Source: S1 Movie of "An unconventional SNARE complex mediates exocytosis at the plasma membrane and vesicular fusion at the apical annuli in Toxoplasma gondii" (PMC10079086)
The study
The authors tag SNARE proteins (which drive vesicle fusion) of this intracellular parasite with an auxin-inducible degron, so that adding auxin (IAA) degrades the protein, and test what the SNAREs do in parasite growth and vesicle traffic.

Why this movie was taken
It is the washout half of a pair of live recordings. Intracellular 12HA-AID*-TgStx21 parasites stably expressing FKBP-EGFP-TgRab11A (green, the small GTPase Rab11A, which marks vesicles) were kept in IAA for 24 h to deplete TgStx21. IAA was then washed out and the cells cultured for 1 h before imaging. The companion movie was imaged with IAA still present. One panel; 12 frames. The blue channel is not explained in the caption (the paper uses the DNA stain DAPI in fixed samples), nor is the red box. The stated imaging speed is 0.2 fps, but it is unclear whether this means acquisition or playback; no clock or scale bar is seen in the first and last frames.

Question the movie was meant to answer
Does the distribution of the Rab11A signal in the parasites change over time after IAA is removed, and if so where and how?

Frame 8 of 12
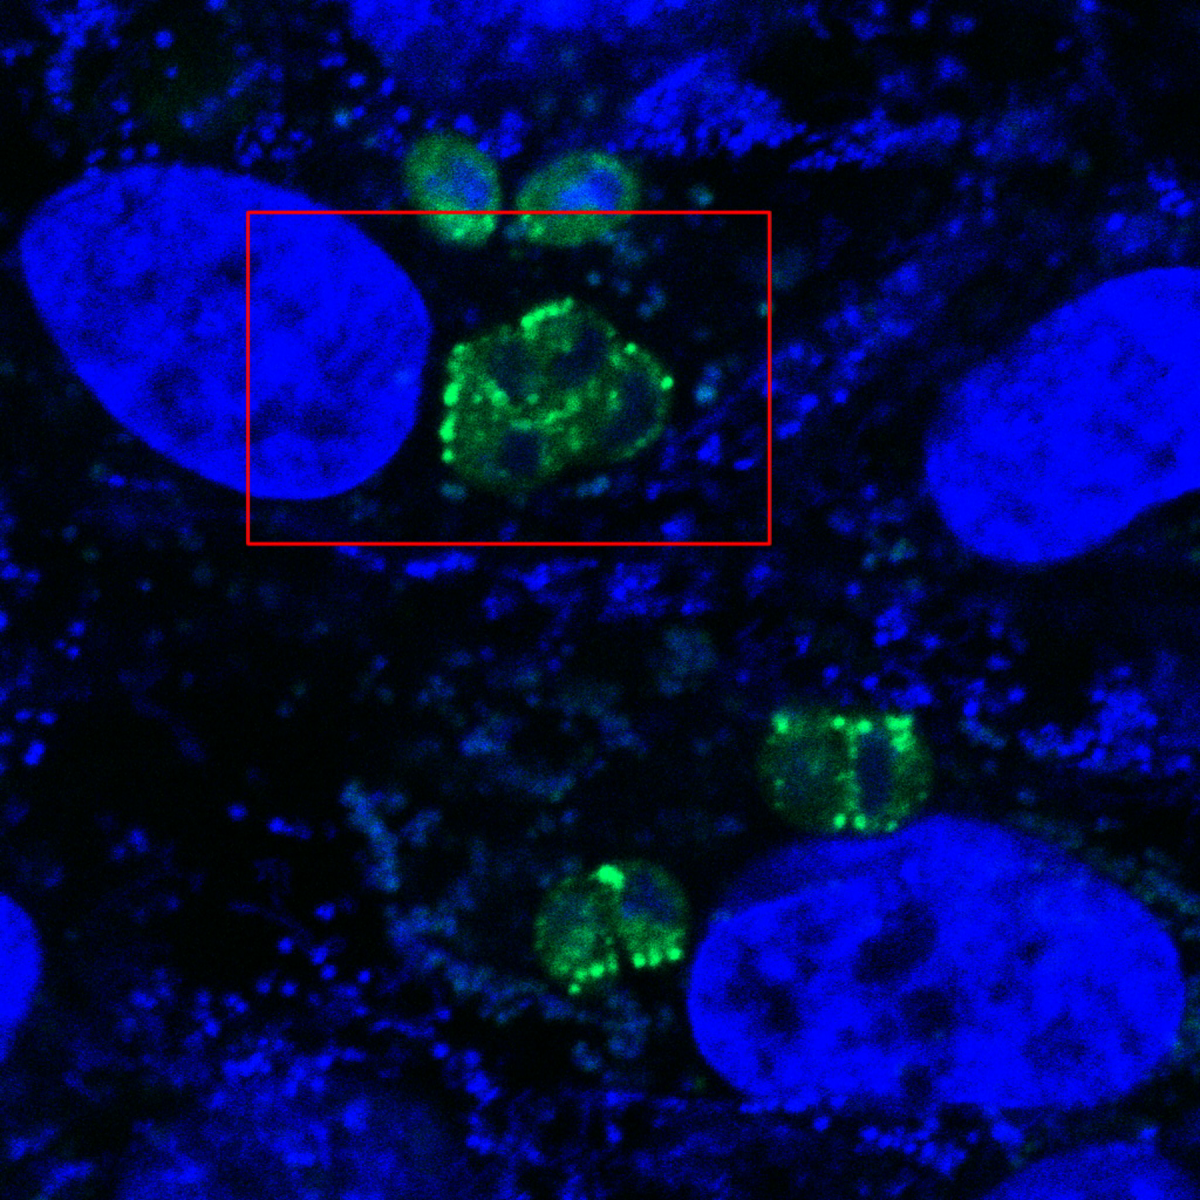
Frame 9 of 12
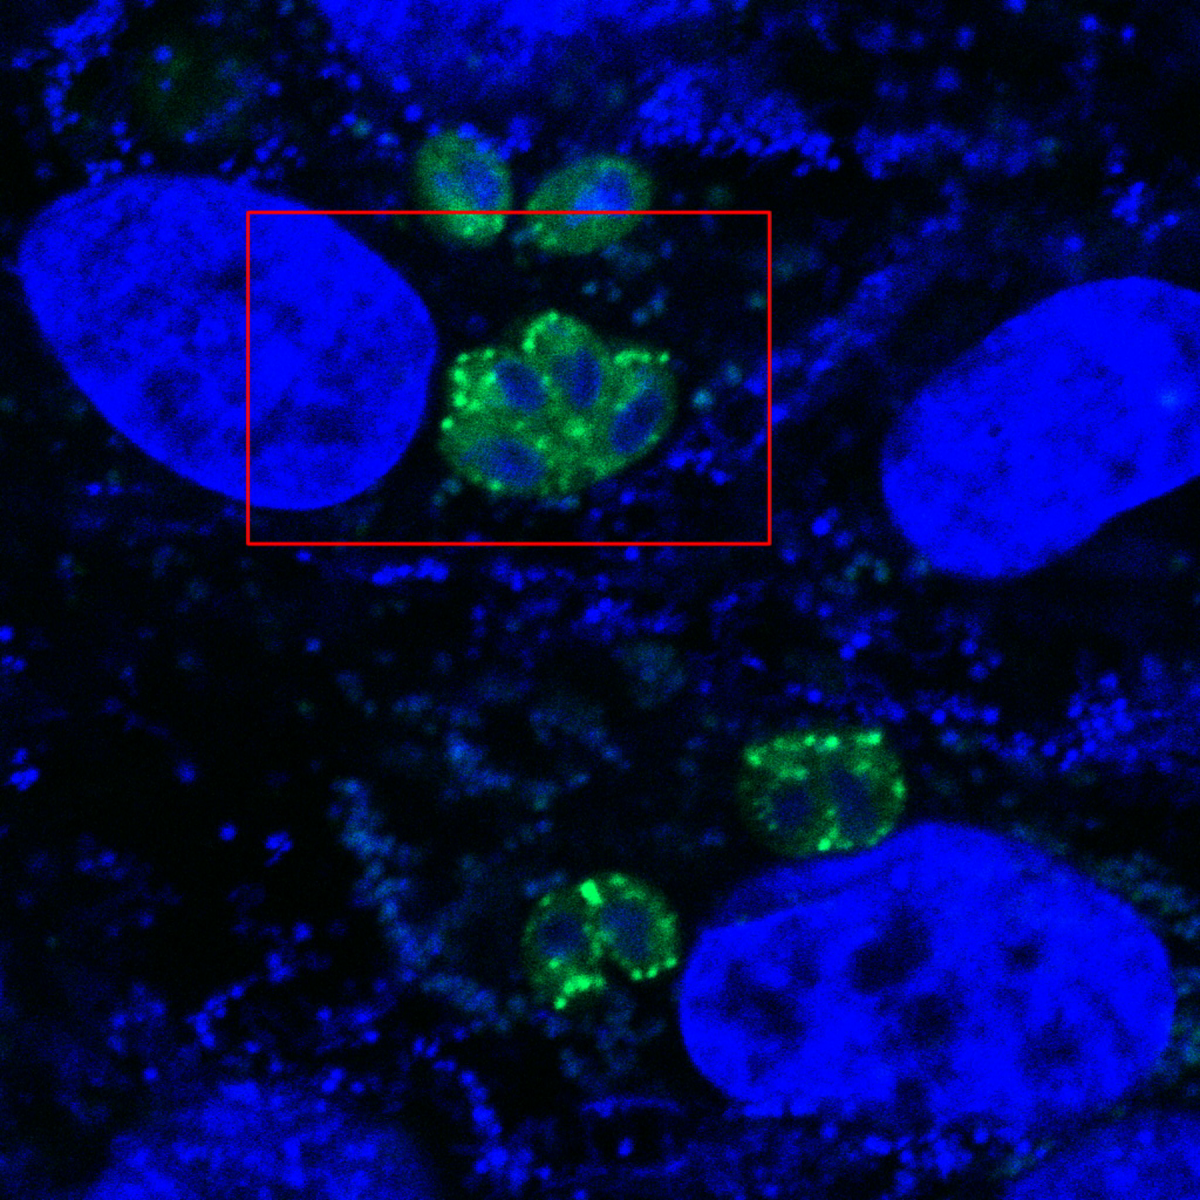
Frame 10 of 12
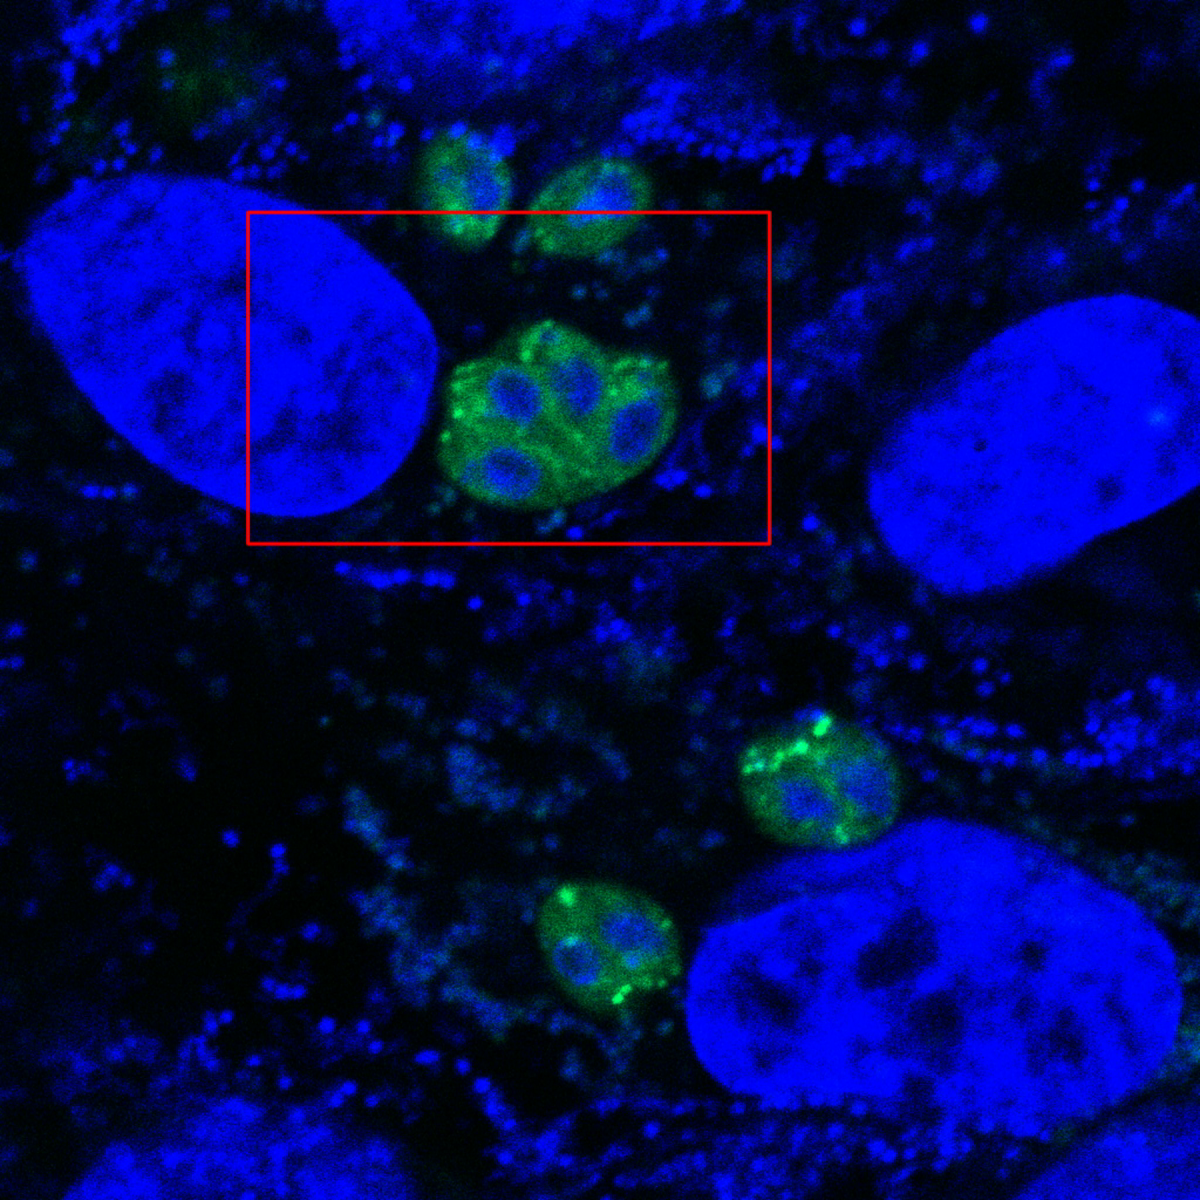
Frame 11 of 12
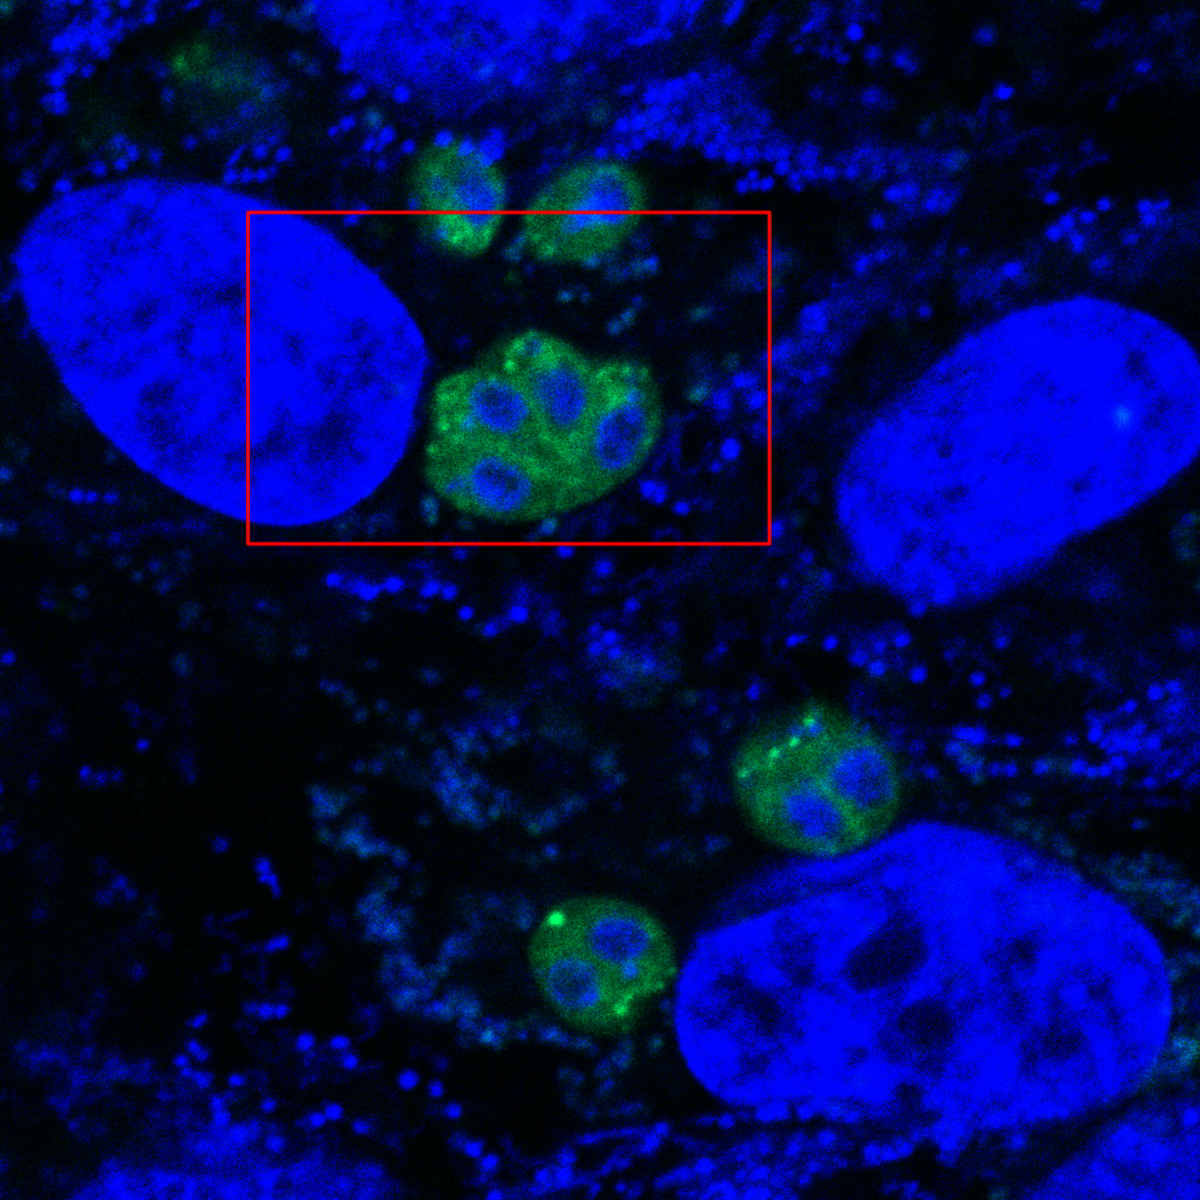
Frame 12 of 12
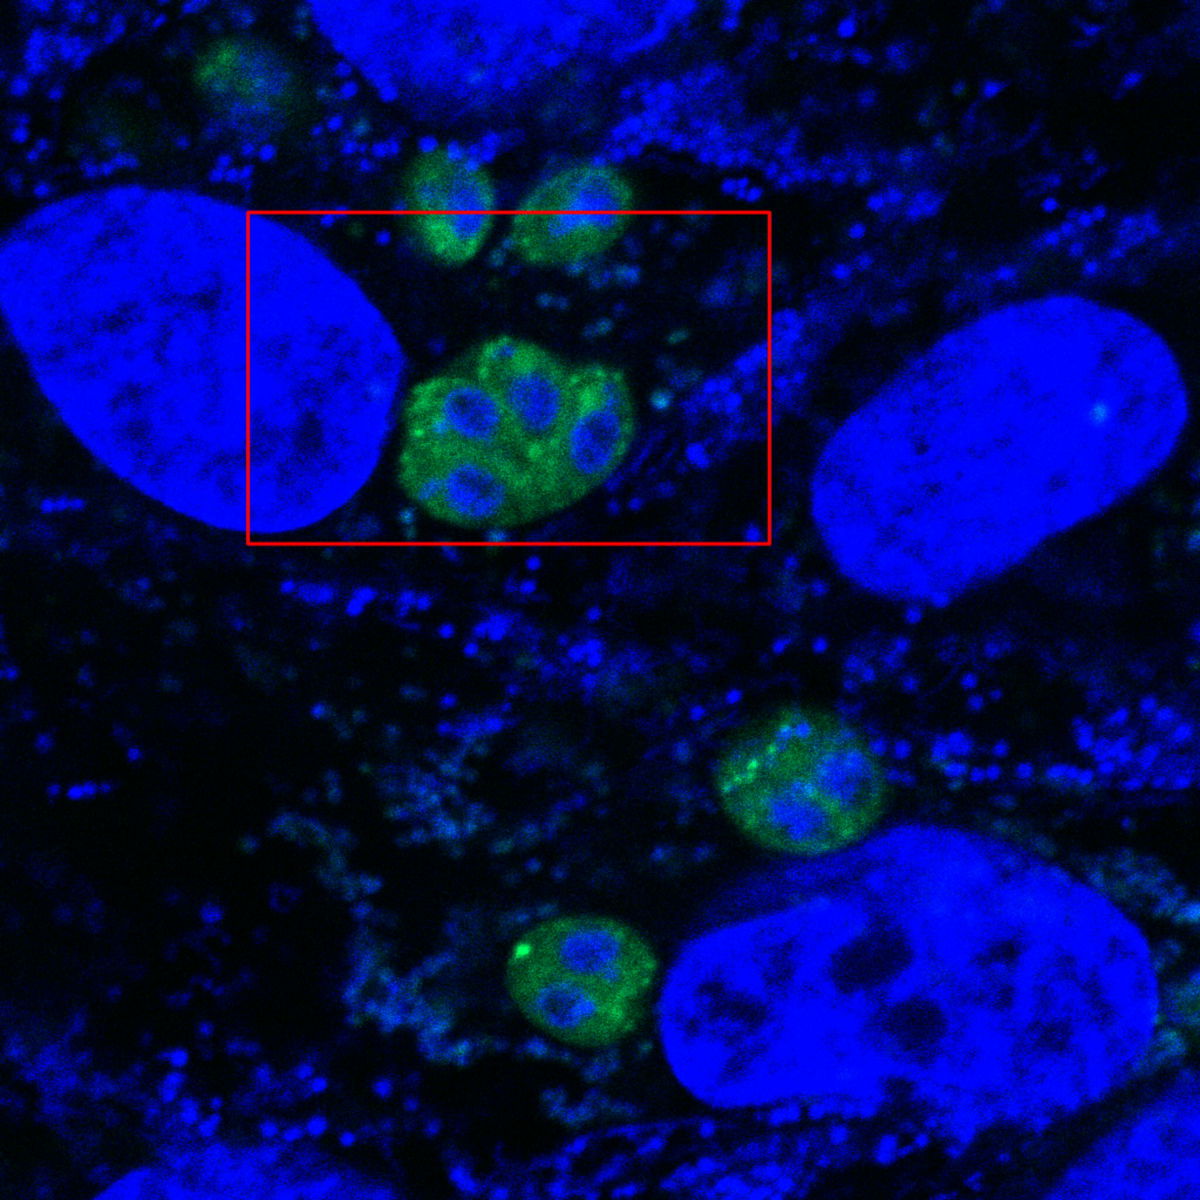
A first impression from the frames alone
Boundaries between sister parasites disappear when Rab11A disperses. Seen: before the switch, clefts, lobes and beaded contacts separate the parasites. By frames 10-12 the rosette is one nearly even field of Rab11A around four nuclei, and the lower pair and its neighbour lose their clear clefts. In the lower pair, diffuse signal appears to extend slightly outside the remaining bead row, which had marked the edge in frames 7-9. Inference: parasites may swell and press together; depth may have changed; or tagged Rab11A may have escaped into the vacuole lumen through damaged parasite membranes. Known: the vacuole membrane passes only small molecules, so it could hold escaped protein and preserve the total signal. A conserved total therefore does not prove that Rab11A is in parasite cytosol.

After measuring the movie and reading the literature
Sister parasite outlines blur as nuclei suddenly stain
In 3 of 3 vacuoles with several parasites, sisters stop looking separate when the Rab11A beads dissolve, and their nuclei abruptly take up the blue signal in the same 10-20 minutes. Spill of protein between the parasites is not shown: only 1 of 3 edges tested clearly suggests it.

What cannot be tested comes first: these files hold no membrane, lumen or permeability marker and one slice per time, so neither spill nor injury can be proved.

What is seen. In 3 of 3 vacuoles with several parasites, the beads of Rab11A fade, the cytosol fills with even green and the notches between sisters close, between frames 8 and 11. Solidity rises from 0.84 to 0.96 in the rosette, 0.92 to 0.96 in the lower pair and 0.89 to 0.98 in its neighbour, although the size of the effect depends on threshold. 'Disappear' is too strong: the rosette keeps apical scallops and a central seam with a dip of a fifth to a third in one pair.

Does green lie outside the parasites? The first reader saw it in the lower pair. My profile does not confirm this at frames 10-11, nor at the rosette's left edge. Only the neighbour shows it then, with a smooth dome over both apical ends, and its relative signal at frame 8 was already similar. All three edges are higher at frame 12, which could be late spill or tilt. Untreated fixed parasites in Fig 4C also show diffuse Rab11A with barely visible seams, although IMC1 marks walls between them. Tight packing below resolution is therefore the best reading of the outlines, at about 70%.

The more useful clue is in the blue channel. Nuclear blue jumps in the dispersal step in 5 of 5 tracked bodies, at most four independent units, early in the upper pair and late elsewhere. Against a simple link, two S2 rosettes with IAA reach 114-136 slowly and keep their beads. Bright nuclei alone are thus not the sign; the sudden jump may be. One S2 parasite does jump, 95 to 191 at the last frame, but its granularity falls only from 0.23 to 0.20 and two apical beads stay. That is one event, and it fits neither cause cleanly.

An abrupt change in parasite state, shared by sisters, is about as likely as not. Sisters share cytoplasm through the residual body. Sudden permeability of intracellular parasites is known after vacuole rupture, a different setting.

The source paper shows the filled rosette in Fig 4E and reads it as restored fusion. I found no discussion there of boundaries or of the blue jump. An IMC marker, a soluble lumen reporter and a membrane-impermeant dye in a z-stack would decide between packing, tilt and spill.

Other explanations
1. Leakage of tagged Rab11A into the vacuole lumen, about 15%. For: neighbour dome and outside signal, later rise at all edges in f12, sudden nuclear blue. Against: 2 of 3 edges do not show it when the clefts close; residual seam and scallops; Fig 4C look-alike. The upper bodies count only if they share a vacuole, which is unknown. The needed test, a lumen or membrane marker, cannot be run on these files.
2. Focus change or rotation as the main cause, about 15%. For: one slice, visibly rotating parasites, nuclei coming into view, the f12 rise outside all rows could be tilt. Against: granularity, outline and nuclear blue change together in 3 vacuoles within two frame steps and, for granularity and blue, in the upper pair about an hour earlier, while host nuclei stay in view.
3. Exchange through the residual body, known between sisters. It can equalise brightness but does not remove membranes; compatible with the best explanation.
4. Saturation, bleaching or display gain. Not supported as the cause: saturated green pixels fall from about 1400-1850 to 24, field mean about constant, background median about 5 throughout. Clipping prevents a test of conserved total green.
5. SNARE recovery after washout (the authors). Explains bead loss and its near absence in S2; does not by itself explain the nuclear jump. The one S2 jump kept its two apical beads, which speaks for a SNARE role in clearing the beads.

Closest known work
Nearest: PMC2629126 (passages opened): intracellular Toxoplasma become suddenly permeable to cytosolic fluorescent protein after IRG-driven vacuole rupture, with rounding before. Same: abrupt change of intracellular parasites seen live. Differs: IFN-gamma, ruptured vacuole, host protein entering; here permeability is only inferred. Left as new: the coincidence of Rab11A dispersal, closing outlines and a nuclear blue jump in a SNARE washout movie.
PMC10079086 (source; text passages, Fig 4 and S4 opened): same dispersal, no comment on boundaries or blue.
PMC5477499 (passages opened): GFP moves between sisters in about 1 min through the residual body, not between vacuoles.
PMC6785269 (passages opened): the same transfer, reduced without CAP.
PMC7255593 (passages opened): Rab11A vesicles and tubules at the residual body; no such dispersal in the passages read.
PMC10857790 (passages opened): same SNAREs at apical annuli; no washout imaging in the passages read.
PMC11468280 (not opened, opening seen): Hoechst and light toxicity in live cells.

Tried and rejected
The dark-ridge (Sato) seam map is dominated by speckle and bead halos. Single threshold masks at 32 merge neighbours or cut edges, so several thresholds were used. Conserved total green was not tested because early beads are clipped. Bead-row profiles in a check use endpoints read by eye from checks, and host vesicles lie just outside the lower row. In a check the S2 'upper left' track switches masks from frame 4 and is used only as a rough check. Searches for live stain uptake gave no direct test.

